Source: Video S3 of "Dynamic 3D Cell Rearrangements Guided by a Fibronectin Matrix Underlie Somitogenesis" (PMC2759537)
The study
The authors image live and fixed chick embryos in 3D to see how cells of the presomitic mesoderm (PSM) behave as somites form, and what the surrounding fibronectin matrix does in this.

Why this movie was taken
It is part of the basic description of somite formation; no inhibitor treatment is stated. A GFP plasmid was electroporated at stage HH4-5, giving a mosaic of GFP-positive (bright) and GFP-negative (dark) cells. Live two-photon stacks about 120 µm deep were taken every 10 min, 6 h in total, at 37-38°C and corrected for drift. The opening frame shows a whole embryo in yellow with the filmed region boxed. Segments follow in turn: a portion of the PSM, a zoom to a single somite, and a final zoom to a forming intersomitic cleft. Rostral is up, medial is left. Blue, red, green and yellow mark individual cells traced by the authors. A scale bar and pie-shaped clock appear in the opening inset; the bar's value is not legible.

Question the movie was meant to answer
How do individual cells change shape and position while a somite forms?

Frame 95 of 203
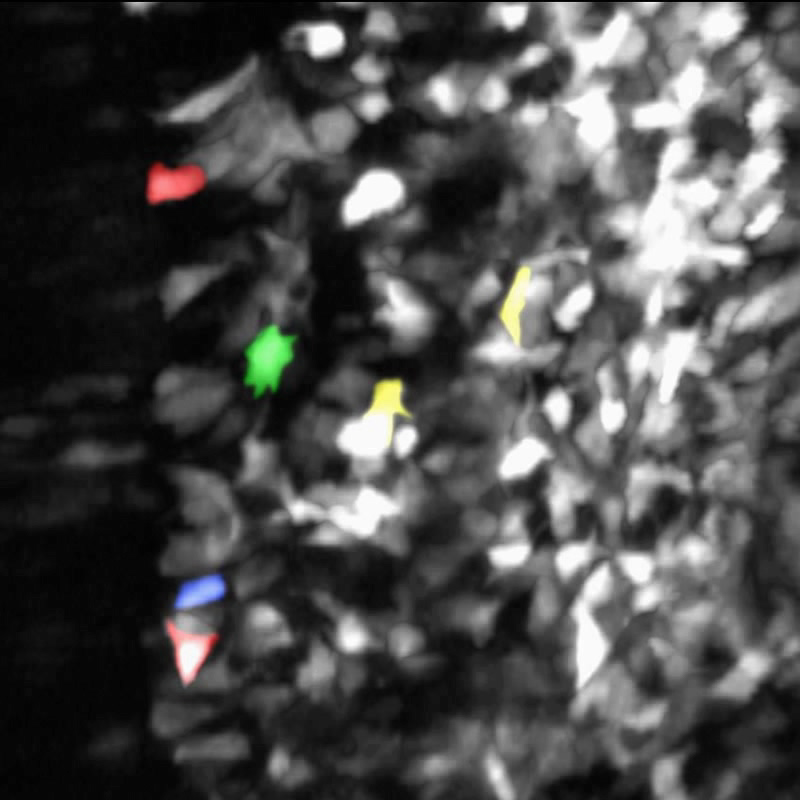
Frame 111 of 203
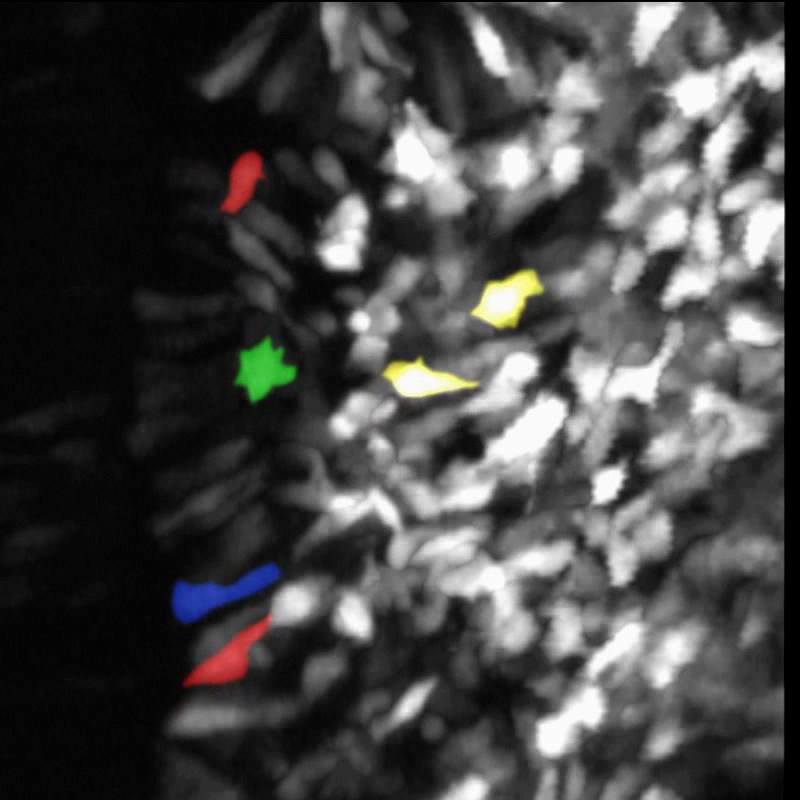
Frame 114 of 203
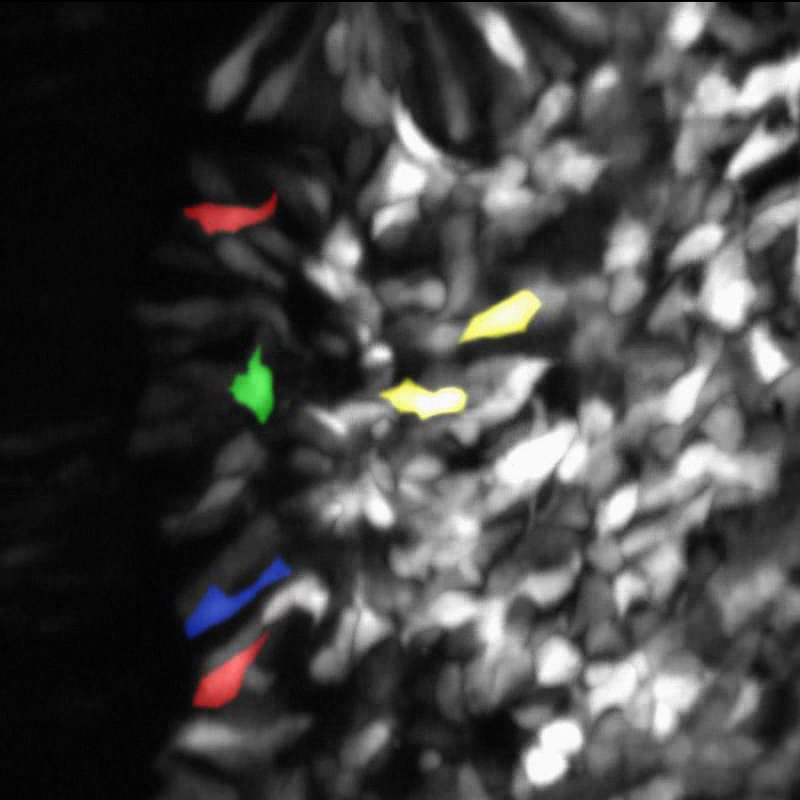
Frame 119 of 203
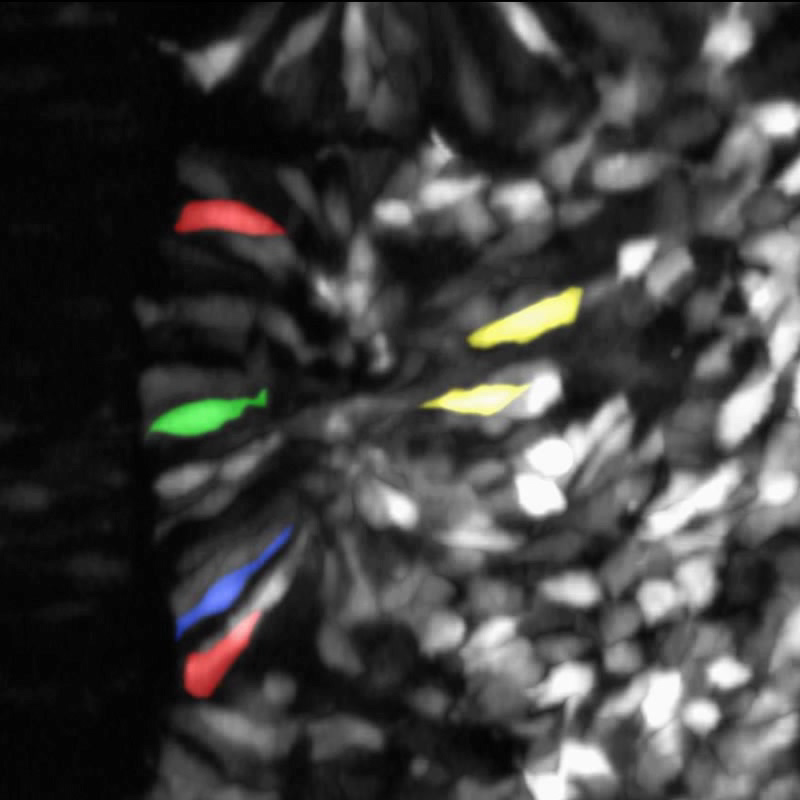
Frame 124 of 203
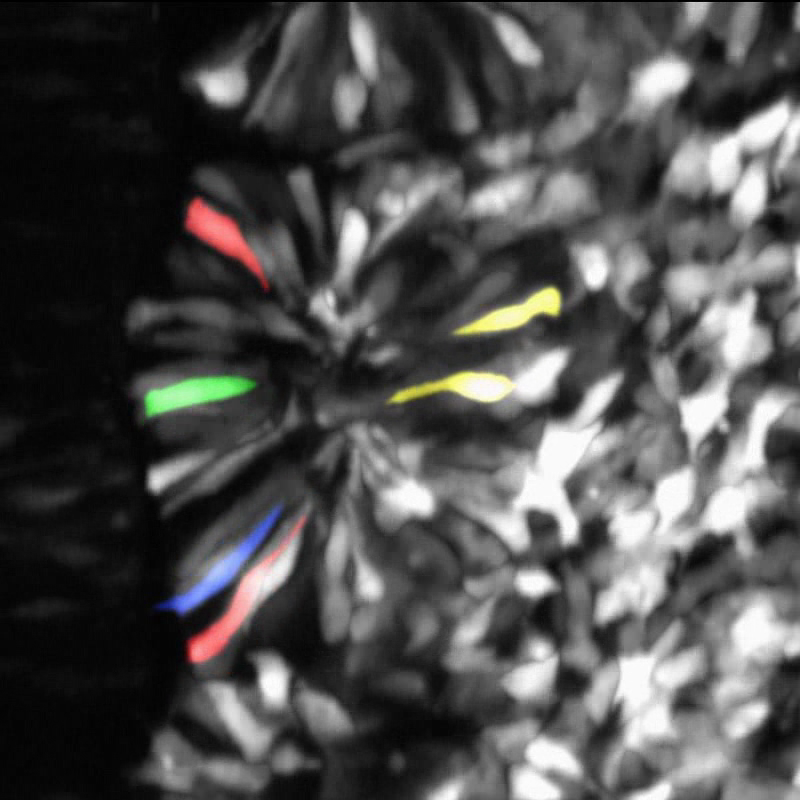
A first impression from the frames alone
An inner cell waits about 200 min, then inserts into the medial epithelium within about 30 min, outer process first. Seen: the cell keeps a changing star or polygon shape with little net movement while its medial neighbours become spindles. It narrows across them, sends a process outward between them, and its body follows to the neural tube edge. By frame 124 it is a smooth wedge. Inference: entry behaves like a switch. Either contact of the outer process with basal matrix triggers it, or a gap opening between spindles permits it. The long wait suggests that protruding alone is not enough. Overlapping depths and manual tracing limit certainty, and this is one cell.

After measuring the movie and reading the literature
Inner somite cell waits hours, then inserts quickly
In a chick embryo, one traced cell sat just inside the forming somite wall for at least 200 minutes and then pushed its outer end to the wall's outer edge within about 30 minutes; the authors already describe this kind of entry and show the cell hourly, but do not comment on its timing.

What cannot be settled comes first. This is 1 of 1 traced egressing cell, and the tests of cause (fibronectin label, raw 3D stack, many inner cells) cannot be run on this material.

As the chick somite forms, its medial cells become a tall epithelium before the core is absorbed. The green cell sits just inside that wall. For 200 min its outer tip stayed 87 +/- 11 px from the medial edge while its outline kept changing. Between frames 115 and 118 the tip crossed the remaining 89 px. A flat-ramp-flat fit gives onset 200 min and duration 30 min, and survives using only frames 105+, dropping the frames where edge detection failed, or using no edge at all. Frame 116 shows a process pointing medially while an anterior arm persists. The body is slower, about 80 min for the centroid. The wait is a minimum, since the cell is in place at frame 95, but identity is secure only from about frame 105, leaving about 100 min of well-tracked wait.

Could the step be optical? The view is a 30 um slab and the wall brightens around entry. Upper-wall correlation is unchanged across 114-118; the lower wall dips, but no more than at frames without entry. I think the movement is real, though earlier contact at another depth is not excluded.

Several results weigh against a general switch. Untraced inner neighbours seem to turn earlier. The three other traced cells, which start at or near the wall, also take single steps of 16-31 px; their outer ends shift less and over 40-80 min.

The proposed triggers are untested. The tip meets the edge only at the end of the step, so visible edge contact by this tip did not start it. No gap is seen in the entry lane beforehand, and a dark slot may hold unlabelled cells. 'Protrusion is not enough' fits an early medial spike without entry and the paper's population data: pseudopodia unchanged, incorporation down from 35/37 to 10/35.

The source paper owns the phenomenon: it names egression, illustrates it with this cell and describes protrusions passing apical adhesions before the body. Fig 2A shows it outside at 0-3 h and inside at 4 h; Figs 3 and S1 add no entry timing. Only this cell's finer kinetics are left as new. Later literature treats core-cell incorporation as known or debated; fly stellate cells are a parallel. Video S4 cannot test repetition.

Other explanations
1. Change of optical section or depth making entry look abrupt (about 10%). FOR: the view is a 30 um slab; medial-wall brightness rose from 20 (frame 114) to 32 (117) and 61 (124) while the neural-tube side rose only 7.7 to 11. AGAINST: upper-wall correlation between frames stays 0.93-0.94 across 114-118, as in adjacent frames; the lower-wall value does dip to 0.85 at 115-116 and 0.87 at 117-118, but equal values occur at 106-107, 109-110 and 119-120 without any entry. Intermediate shapes are continuous.

2. The cell already touched the medial edge at another depth (about 10%). Needs the raw stack, which is not available. No process from the cell reaches the edge in the slab before frame 116.

3. Hand-trace identity error (about 5% for frames 105-124, higher before). The underlying signal shows one bright body changing from polygon to spindle over 113-119. Restricting to frames 105+ keeps the step but shortens the securely tracked wait to about 100 min.

4. Basal-matrix contact as switch: not tested. The order seen argues against edge contact by this tip as initiator; contact could stabilise the final shape.

5. Gap-permissive entry: no gap seen, not excluded.

6. Wall elongation engulfing a stationary cell: may contribute to the wait, but cannot explain the 88 px medial tip advance between frames 115 and 118 in the drift-corrected view, reproduced by the edge-free fit.

7. Post-mitotic re-entry: no rounding or division seen before entry, though 10-min sampling could miss one.

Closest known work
Nearest: PMC2759537, the source paper (opened): same cell, same movement, process-first route and hourly outlines. Left as new: only the finer timing of this one cell (at least 200 min, or about 100 min securely tracked, then about 30 min for the tip).

PMC9919497 (opened): fixed-tissue chick study citing time-lapse and fate-mapping evidence that core cells can relocate to the epithelium; its own data suggest core cells never epithelialise. No kinetics in the passages read.

PMC6107556 (opened): live imaging of already formed chick somites; random cell motion in early somites; no core-cell insertion in the passages read.

PMC2963794 (opened): Drosophila stellate cells push between epithelial cells as contacts loosen; neighbours supply polarity cues, and integration persists when basement membrane deposition fails. Same class of event in another system; no single-cell wait time in the passages read.

PMC12274442 and PMC10247533 (abstracts only): Xenopus apical emergence and mouse rosette radial intercalation; related insertions in other geometries.

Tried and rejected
Automatic medial-edge detection failed at frames 113-115 and was interpolated; dropping those frames or the edge altogether gave the same step. Matching the unpainted segment to the painted one returned nothing. Searching for a pre-formed gap: none in the entry lane, and uninformative with unlabelled cells. Looking for other egressing cells in S3: untraced inner cells caudal to the green cell (tilting over frames 101-107) and rostral to it (reorienting over 103-106) turn towards the wall earlier, some remaining at the inner face; by eye only, not reliably tracked. This goes against a shared 200-min wait. Using the 3 other traced medial cells as controls: not equivalent, since they start at or near the wall; they too show single large centroid steps, and their aspect-ratio fits barely or modestly prefer a ramp (dAIC 2-21, green 17), so shape change alone does not single out the green cell. Video S4 treated segment: individual inner cells could not be followed confidently.

